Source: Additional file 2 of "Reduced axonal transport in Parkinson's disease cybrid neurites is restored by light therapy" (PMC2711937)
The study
The authors use human cybrid cells, made by fusing platelets from Parkinson's disease (PD) patients or disease-free controls with SH-SY5Y neuroblastoma cells lacking mitochondrial DNA. The cells are differentiated into non-dividing, process-bearing neuronal cells. The authors film mitochondria in the processes, with or without a single exposure to near-infrared laser light.

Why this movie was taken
It is one of four example movies (PD line PD63 and control line CNT68, each untreated and light-treated). This one shows one process of a PD63 cell (passage 25, 12 days in 6 nM staurosporine), recorded 85 minutes after 810 nm light at 50 mW/cm2 for 40 s. Single panel, greyscale widefield fluorescence: bright objects are mitochondria labelled with MitoTracker CMXRos (MTRed). Standard recordings took one image every 3 s for 2 min at 37°C; this file has only 8 frames, so its exact frame spacing is uncertain. No clock or scale bar is printed, and the direction of the cell body is not stated.

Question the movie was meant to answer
How do the labelled mitochondria in this process behave during the recording, and do any change position, in which direction and how far?

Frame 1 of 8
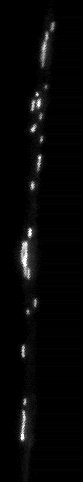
This thin process, grown by a differentiated PD63 cybrid, depends on mitochondria delivered along its length to supply ATP and buffer calcium far from the cell body. In neurons generally, kinesin-1 carries mitochondria toward microtubule plus ends and dynein toward minus ends, while docking holds many still, so individual organelles alternate between runs and pauses. The cell's mitochondrial DNA comes from a PD patient's platelets, on an SH-SY5Y nuclear background, so an inherited respiratory defect could starve these ATP-driven motors. Near-infrared light is thought to act partly through cytochrome c oxidase; the recording probes movement 85 minutes after that exposure.

MTRed accumulates in mitochondria with a membrane potential, so the labelled organelles were polarised when loaded, though brightness here is not a reliable measure of their present potential. They form a discontinuous file of separate rods and short or dot-like bodies: a long rod lies near each end of the filmed segment, a group of short mitochondria lies near one of them, and the brightest grouping sits mid-process. There, closely apposed strands probably represent several mitochondria side by side, although blur could hide a single folded one. Dark stretches separate many neighbours, leaving room to detect displacement. One frame cannot tell docked from moving mitochondria, and without knowing where the cell body lies, direction cannot be called anterograde or retrograde.

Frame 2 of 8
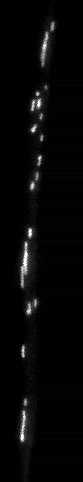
Motors now drive a few mitochondria along the process while most stay put, as expected if motors act on individual organelles and most others are docked. At least two leave the mid-process grouping, both away from the group of short mitochondria, which supports the earlier reading of several mitochondria side by side. A strand that lay beside the brightest rod has slid by slightly more than its own length and now extends past the rod's end. Sliding along a microtubule explains this better than growth, although stretching or unfolding remains possible. The short body at the grouping's leading edge has also gone, and the faint dot further along has gained a short, bright body. The two match in size, so one mitochondrion has probably run about three of its own lengths and now overlaps the dot. This explains the loss and the gain together better than refocusing.

In the stretch between the group and the mid-process grouping, the short rod is now two bodies, one displaced the same way by about its own length. Fission could do this, but two abutting mitochondria, one of them carried off, is as likely.

The end rods and most short mitochondria hold position, so drift of the whole process cannot account for these shifts.

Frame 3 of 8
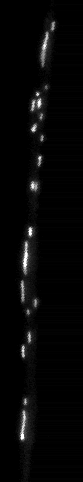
Motors keep carrying a few mitochondria the same way, away from the group of short mitochondria, while most neighbours stay docked. The sliding mid-process strand has moved on by about two-thirds of its length and now lies clear of its partner, which has held position. That weakens stretching or unfolding and supports transport of a separate mitochondrion. The small body that left its abutting neighbour has moved about another length and now lies beside the next stationary mitochondrion; whether it will pass, dock or fuse is not yet clear.

Beyond the grouping, the short rod that had reached the faint dot has travelled nearly three more of its own lengths. It now lies clear, close to a stationary rod, and the dot is left where it was with its earlier brightness. This second large step strengthens the reading that the rod came from the mid-process grouping and only overlapped the dot in frame 2, with no lasting fusion.

These unequal steps past fixed neighbours argue for individually driven organelles rather than bulk flow, though the motor and anterograde or retrograde sense remain unknown.

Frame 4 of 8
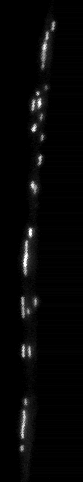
Transport continues in the same direction, and the moving mitochondria pass docked ones without displacing them. The sliding mid-process strand advances by roughly three-quarters of its length, widening its gap from its former partner, and now lies alongside the short body and dot that have held position. The short rod that ran ahead of it goes slightly more than one more length, less than half its previous step, and draws level with the stationary rod while staying separate. This supports its identity as a single carried organelle; the two probably occupy parallel tracks.

At the far end, a dot now lies just beyond the long rod, whose tip was bright in frame 3. The rod barely shortens and loses that bright tip, so departure of an overlapping small mitochondrion, by one and a half to two of its lengths in the same direction as the runners, seems likelier than fission. At the opposite end, a short piece again looks distinct from the long rod, as it did in frame 1. Two abutting mitochondria with a small relative slide explain this better than a new fission.

The small body that reached its stationary neighbour has hardly advanced, suggesting a pause.

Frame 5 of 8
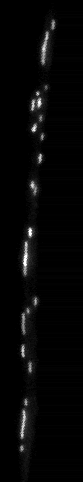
The same two mitochondria keep running past docked neighbours, and now at similar rates. The sliding mid-process strand advances by about three-quarters of its length, as in the previous interval, clearing the short body and dot, which hold position. One member of the level pair ahead leaves by about one and a half of its own lengths while the other stays. Continued direction makes the leaver probably the earlier runner, so this was passing on a separate track, with no lasting tether or fusion. The long and the short organelle cover nearly the same distance, which suggests that size is not limiting motor speed here.

The small body that seemed paused now emerges slightly beyond its stationary neighbour, suggesting a slow restart, although rotation of the overlapping pair is possible.

At the opposite end, the gap between the long rod and its short piece partly fills in, while the end facing the group of short mitochondria draws back by about a tenth of the rod's length. This favours a small reversible shift or overlap over fission, and does not show fusion. The far end of the segment holds still.

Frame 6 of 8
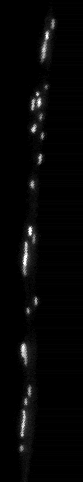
The same two mitochondria run on in the same direction, and the small body that had stalled has probably joined them. Beside its former stationary neighbour only one body remains, and a similar small one now lies next to the bright short mitochondrion at the mid-process grouping, about five of its own lengths further along. That neighbour has not dimmed, so the small body has arrived rather than split from it. Motor re-engagement after a pause would explain this and favours the slow restart over rotation. The organelle was not seen in between, looks dimmer, and would have made a larger step than either runner, so its identity is probable only.

The sliding mid-process strand advances by about one and a half lengths, roughly double its last step, and now overlaps the stationary rod ahead; their combined signal is brighter, but fusion is not shown. The leading short rod moves about two lengths, nearing the dot by the long end rod. Both steps grew, so faster motors or a longer frame interval is possible.

At the opposite end, the long rod's end facing the group of short mitochondria draws back by about a seventh of its length, against the runners, while its short piece brightens and looks distinct again. One of two overlapping mitochondria sliding backward would explain this, though shortening or a change of focus could contribute. The other docked mitochondria hold position.

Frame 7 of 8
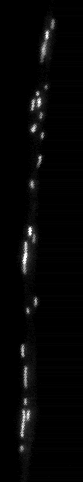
Two motor-driven mitochondria keep running in the same direction, and the long one passes a docked mitochondrion without lasting fusion. The mid-process strand emerges beyond the stationary rod it overlapped, advancing by roughly its own length. The rod is left in place and dimmer, so the extra brightness in frame 6 came from overlap. The leading short rod travels slightly more than two of its lengths, passes the stationary dot and now lies alongside the long end rod, probably on a parallel track.

The two runners cover nearly equal distances and keep their spacing, so they probably move at similar speeds despite their different sizes.

The small body beside the bright short mitochondrion has barely moved, so it has probably paused again next to a stationary neighbour. Local crowding or a shared anchoring site could cause this, but two stalls cannot establish either. Both end rods and the group of short mitochondria hold position, so motility remains confined to a minority.

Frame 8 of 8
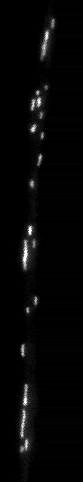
Motors carry the same two mitochondria onward in the same direction, but the leader now pulls ahead. The short rod travels nearly three of its lengths, clears the docked long end rod and reaches the dot beyond it. The mid-process strand moves slightly less than its own length, so its leading end overlaps the fixed dot and nears the end rod. Their widening spacing qualifies the earlier inference of similar speeds. Differences in motor engagement or a brief slowing of the longer organelle could explain it.

The small body beside the bright short mitochondrion advances by just over half its length, suggesting another slow restart. The mid-process partner may slip slightly backwards, but this is close to positional uncertainty.

Over the recording the strand covers nearly seven of its lengths, and the short rod, if it is the one that left the mid-process grouping, about sixteen, while most mitochondria stay put. This shows sustained one-way transport of a minority. Without scale, timing or cell-body position, speed and anterograde or retrograde sense remain unknown, and this process alone cannot show a light effect.

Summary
The process depends on mitochondria for ATP and calcium buffering along its length. Motors carry some of them along microtubules, while docking holds others in place. In frame 1, about eighteen polarised-when-loaded bodies formed a broken file, counting the mid-process grouping once although it held at least three. By frame 2 a strand was sliding out of that grouping, and by frame 3 it was separate. It moved on in every interval to frame 8, passing docked mitochondria in frames 4-5 and 6-7. A short rod probably left the same grouping in frames 1-2, overlapped a fixed dot in frame 2 and was clear of it by frame 3. It then ran ahead of the strand, passing a stationary rod in frames 4-5 and the long end rod in frames 7-8. A third, small body left an abutting neighbour at frame 2, stalled at frames 3-5, probably jumped ahead by frame 6, paused again at frame 7 and edged forward at frame 8. A dot made one step from the tip of the far end rod by frame 4 and then stayed. At the opposite end, part of the long rod drew back a little in frames 5-8. The rest essentially held position, so motility was individual, with all long runs in one direction, not bulk flow. Only frame order is known; at the nominal 3 s spacing eight frames would span 21 s, but the true interval is uncertain.

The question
Most labelled mitochondria stay docked, but two clearly travel and a small body and a dot probably do, all away from the group of short mitochondria. The strand covers nearly seven of its own lengths (frames 1-8). The short rod covers about ten of its lengths from frame 3 to frame 8, and about sixteen if followed back to the grouping in frame 1. The small body covers roughly eight, about five of them in one unseen jump. The dot moves one and a half to two lengths, once. No clear reverse run occurs; the drawn-back end of the long rod shifts by about a quarter of the rod's length at most, part of it slow drift, and could be a backward slide, shortening or focus. The movie therefore answers behaviour and relative displacement clearly, with frames 2, 3, 5, 6 and 8 the strongest evidence. It answers direction and distance only partly: anterograde or retrograde sense, micrometres and speed cannot be given. The study's untreated PD63 example shows one clear, shorter run, and its untreated control example shows movement both ways, but single processes cannot show an effect of light or disease.

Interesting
First, the small body stalled twice, each time beside a docked mitochondrion (frames 3-5 and 6-7), and went on the same way. In zebrafish axons, mitochondria near a stationary one pause more often and usually resume their original direction (PMC6579510), so crowding is a good candidate. A shared anchor such as syntaphilin (PMC4930613), or local calcium acting through Miro (PMC3767916), could also stop it. Confidence is low, given two stalls and one unseen jump. Faster imaging with a calcium reporter, and syntaphilin knockdown, would test this.

Second, the strand and rod passed docked mitochondria and came out separate, leaving them in place (frames 4-5 and 6-8). Passing is well supported; parallel microtubule tracks and absence of fusion are inferred. In fly axons, moving and stationary mitochondria do fuse and divide (PMC4705540), so brief exchange cannot be excluded. Super-resolution imaging with labelled microtubules would test the tracks, and matrix photoactivatable GFP would reveal any content exchange.

Third, the long strand fell behind the much shorter rod at first (frames 1-3), matched it (3-5), gained on it (5-6), matched it again (6-7) and fell behind once more (7-8). Size alone may therefore not set speed, with motor number or engagement mattering more. Confidence is moderate to low for two organelles. Length and speed could be correlated across many timed tracks, with tagged kinesin or dynein.

